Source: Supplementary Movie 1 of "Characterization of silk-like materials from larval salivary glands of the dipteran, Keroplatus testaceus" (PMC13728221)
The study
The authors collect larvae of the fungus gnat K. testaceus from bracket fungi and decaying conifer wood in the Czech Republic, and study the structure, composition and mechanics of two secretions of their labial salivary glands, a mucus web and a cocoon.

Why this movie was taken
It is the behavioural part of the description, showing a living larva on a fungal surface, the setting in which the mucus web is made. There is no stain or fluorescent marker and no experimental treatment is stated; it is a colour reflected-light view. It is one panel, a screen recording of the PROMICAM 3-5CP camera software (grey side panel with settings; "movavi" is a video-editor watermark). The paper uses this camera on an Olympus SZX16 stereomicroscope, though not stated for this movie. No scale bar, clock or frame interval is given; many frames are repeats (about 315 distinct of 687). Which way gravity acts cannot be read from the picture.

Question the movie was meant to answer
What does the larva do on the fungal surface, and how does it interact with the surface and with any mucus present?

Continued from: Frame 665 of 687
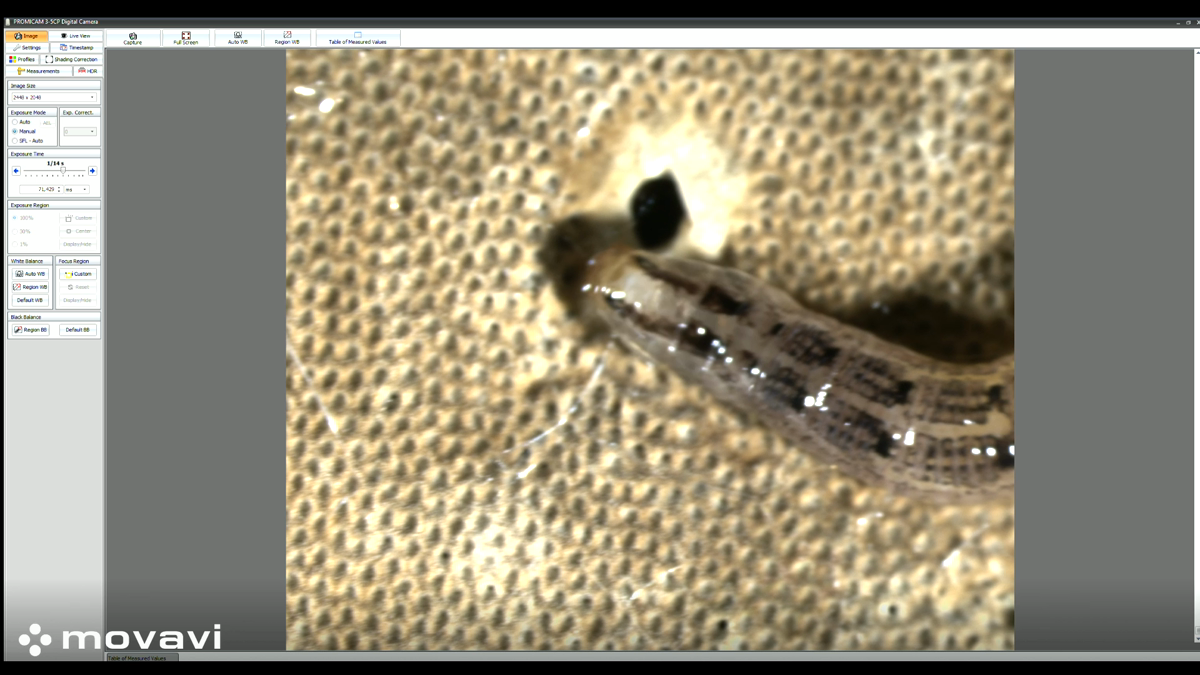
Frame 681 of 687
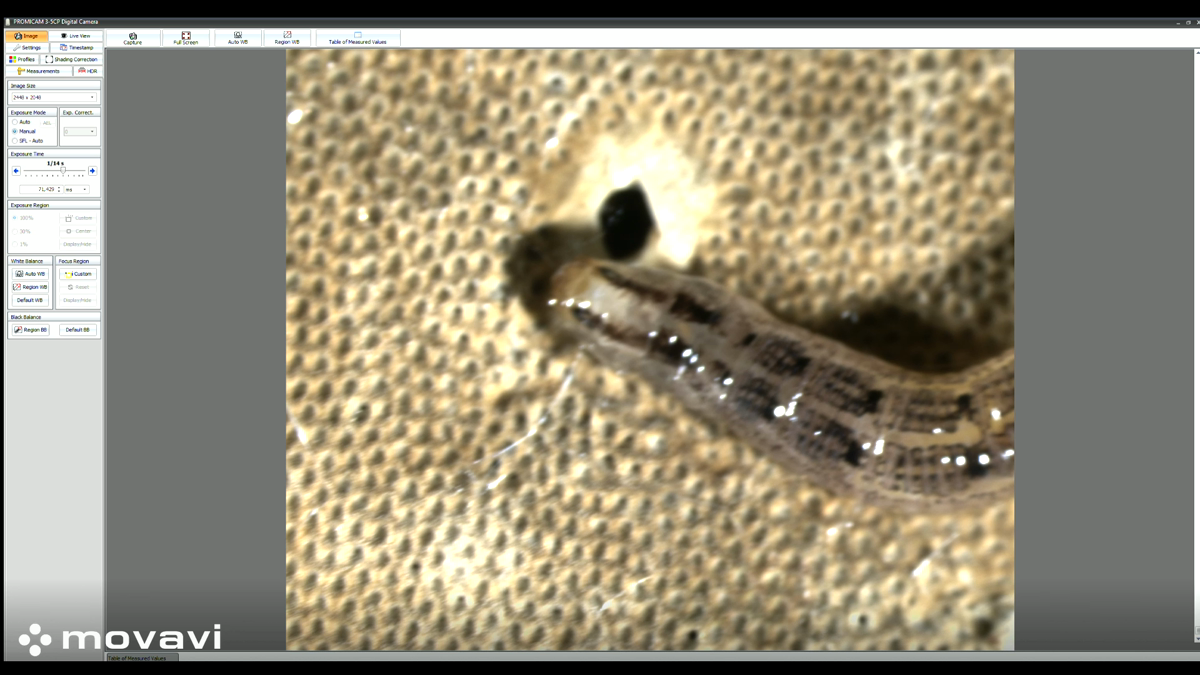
The larva now holds its head out beside the dark hole and makes only a slight turn. Early on, the amber capsule rotates a little back from the hole, as the glints on it shift and those along the near side of the collar fade; after that, head and collar hardly change. Larva and fungus drift together in the view, and the spacing from the head to the first large paired marks stays almost constant, so there is no new reach or crawling. Steady muscle tone and fluid pressure probably maintain the posture.

The mucus cord keeps its length and place on the fungus, its near end still beneath the collar's flank and behind the mouth region. That fits release from the mouthparts, but with the head this still, a hidden attachment is not tested. Faint lines in the shadow ahead of the head may be other web strands. No material visibly leaves or enters the mouth, so this hold adds no evidence for secretion or feeding.

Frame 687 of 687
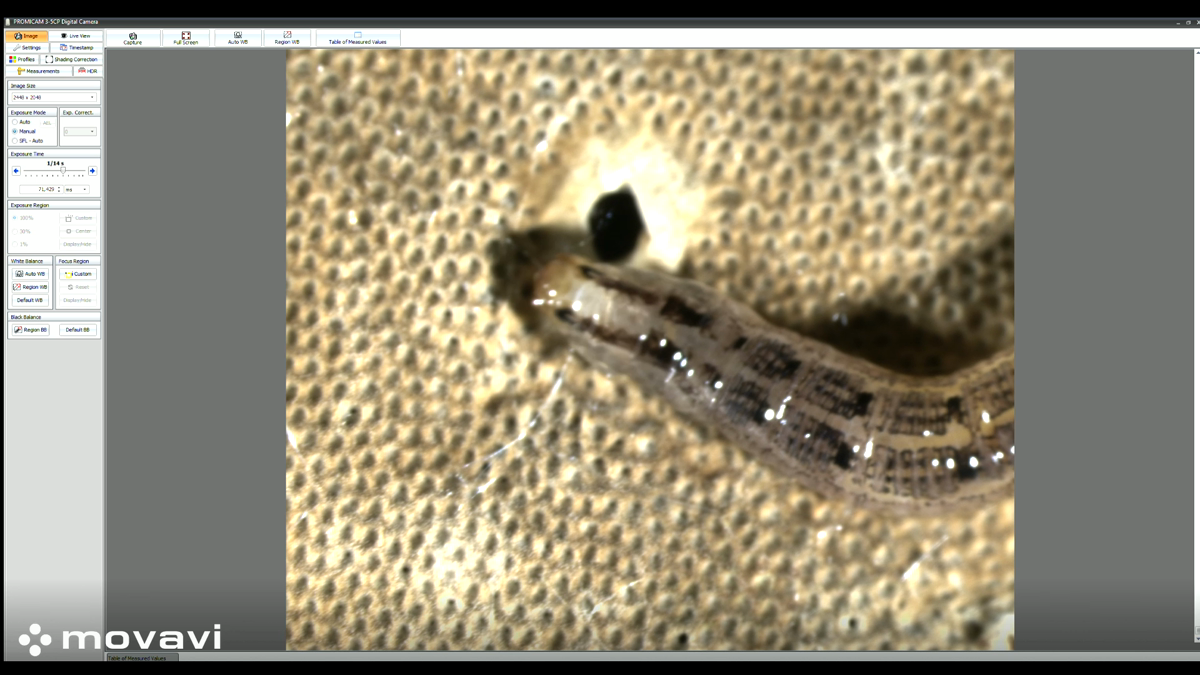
The larva ends the movie with a small forward push of its head, then holds still. Against the dark hole, the amber capsule and the front of its dark side stripes gain a little ground early and then stop, while the first large paired marks mostly drift with the fungus. The pale skin between them lengthens slightly and shows fine cross-creases, so the collar is probably unfolding as retractor muscles ease and fluid pressure pushes the head out. Glints on the capsule rearrange, which fits a slight turn.

The mucus cord stays on the fungus and does not follow this push, which modestly strengthens the case for its release from the mouthparts, though the movement is small.

Across the movie, the larva mostly probes the pores from a braced body, backs its trunk up once by a few pore spacings while its head is joined to mucus, and at times stretches sticky mucus between head and fungus. That mucus probably included older web, because its far end lay within about one pore of the anchor of the band met earlier. Whether fresh secretion was added, and whether any mucus was eaten, remains unresolved.

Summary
The larva works like a hydraulic probe: body-wall muscles probably act on pressurised fluid, extending the soft front segments from a braced rear while retractors pull the amber head capsule in. No clock or frame interval is given, so times are frame numbers.

The larva reached, withdrew and reached again over the pores (frames 1–87). It swung its head onto a mucus band (101–187), then worked along it with repeated strokes (187–273). It moved to new pores, withdrew, and made a long reach that nearly doubled the distance from head to first large paired marks (397–471), before retracting (471–513). At 513–545 a mucus bridge appeared as the head pulled away. The head returned to it, and while it was there the trunk slid rearward by three to four pore spacings (about 551–593). The head then pulled back too, stretching the mucus into a thinner cord (593–631). It worked at the cord's end (631–651), turned away and largely held still (651–687), while the cord stayed on the fungus. Apart from that one backward step, and a forward stretch of nearly two pore spacings at the bend (295–323), the trunk in view stayed close to its place.

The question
Partly answered. The larva repeatedly probes a small area of pores with its head from a braced trunk (clearest at 1–87 and 359–513), and backs up once. It also handles mucus: a band converges on the head at 187–211, and a cord, its far end fixed to the fungus, follows the retreating head at 593–631. The mucus is therefore sticky and extensible. By 651–687 the cord no longer follows the head, so it was probably released. The authors describe this recording as a larva feeding on fungus, producing mucus, eating it with spores, and moving upside down. The frames are compatible with that, especially the repeated head strokes on shrinking mucus strips at 203–235. They do not show it directly: the mouthparts are never resolved, no flow into or out of the mouth is visible, and gravity cannot be read.

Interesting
1. The larva seems to reuse its web. The bridge and cord of 521–687 end within about one pore of the anchor of the band seen at 133–205, and that band already ran to pores the head had not visited in the movie. I am fairly confident that older web was involved; how much fresh mucus was added is unknown. Dusting the web with fluorescent particles beforehand, then filming under fixed light, would separate old from new and show whether particles enter the gut.

2. A small orange arthropod walks along the larva's flank and climbs into the dark hole beside it (about 323–523), with no visible response from the larva. A similar one walks out of view early on (1–75). I am confident that it moves by itself; its identity and whether it is the same individual are unknown. The web may not catch every small animal, or this one may have avoided the threads. Releasing marked mites and springtails onto webs and recording captures and larval responses would test this.

3. The trunk moved rearward first, then the head followed, with the pale front skin stretched in between. This may be one backward crawling step, with mucus perhaps helping to hold the head. The order of movement is well supported; the role of mucus is a guess. Filming whole larvae from the side, before and after clearing mucus from around the head, would show what anchors each end.

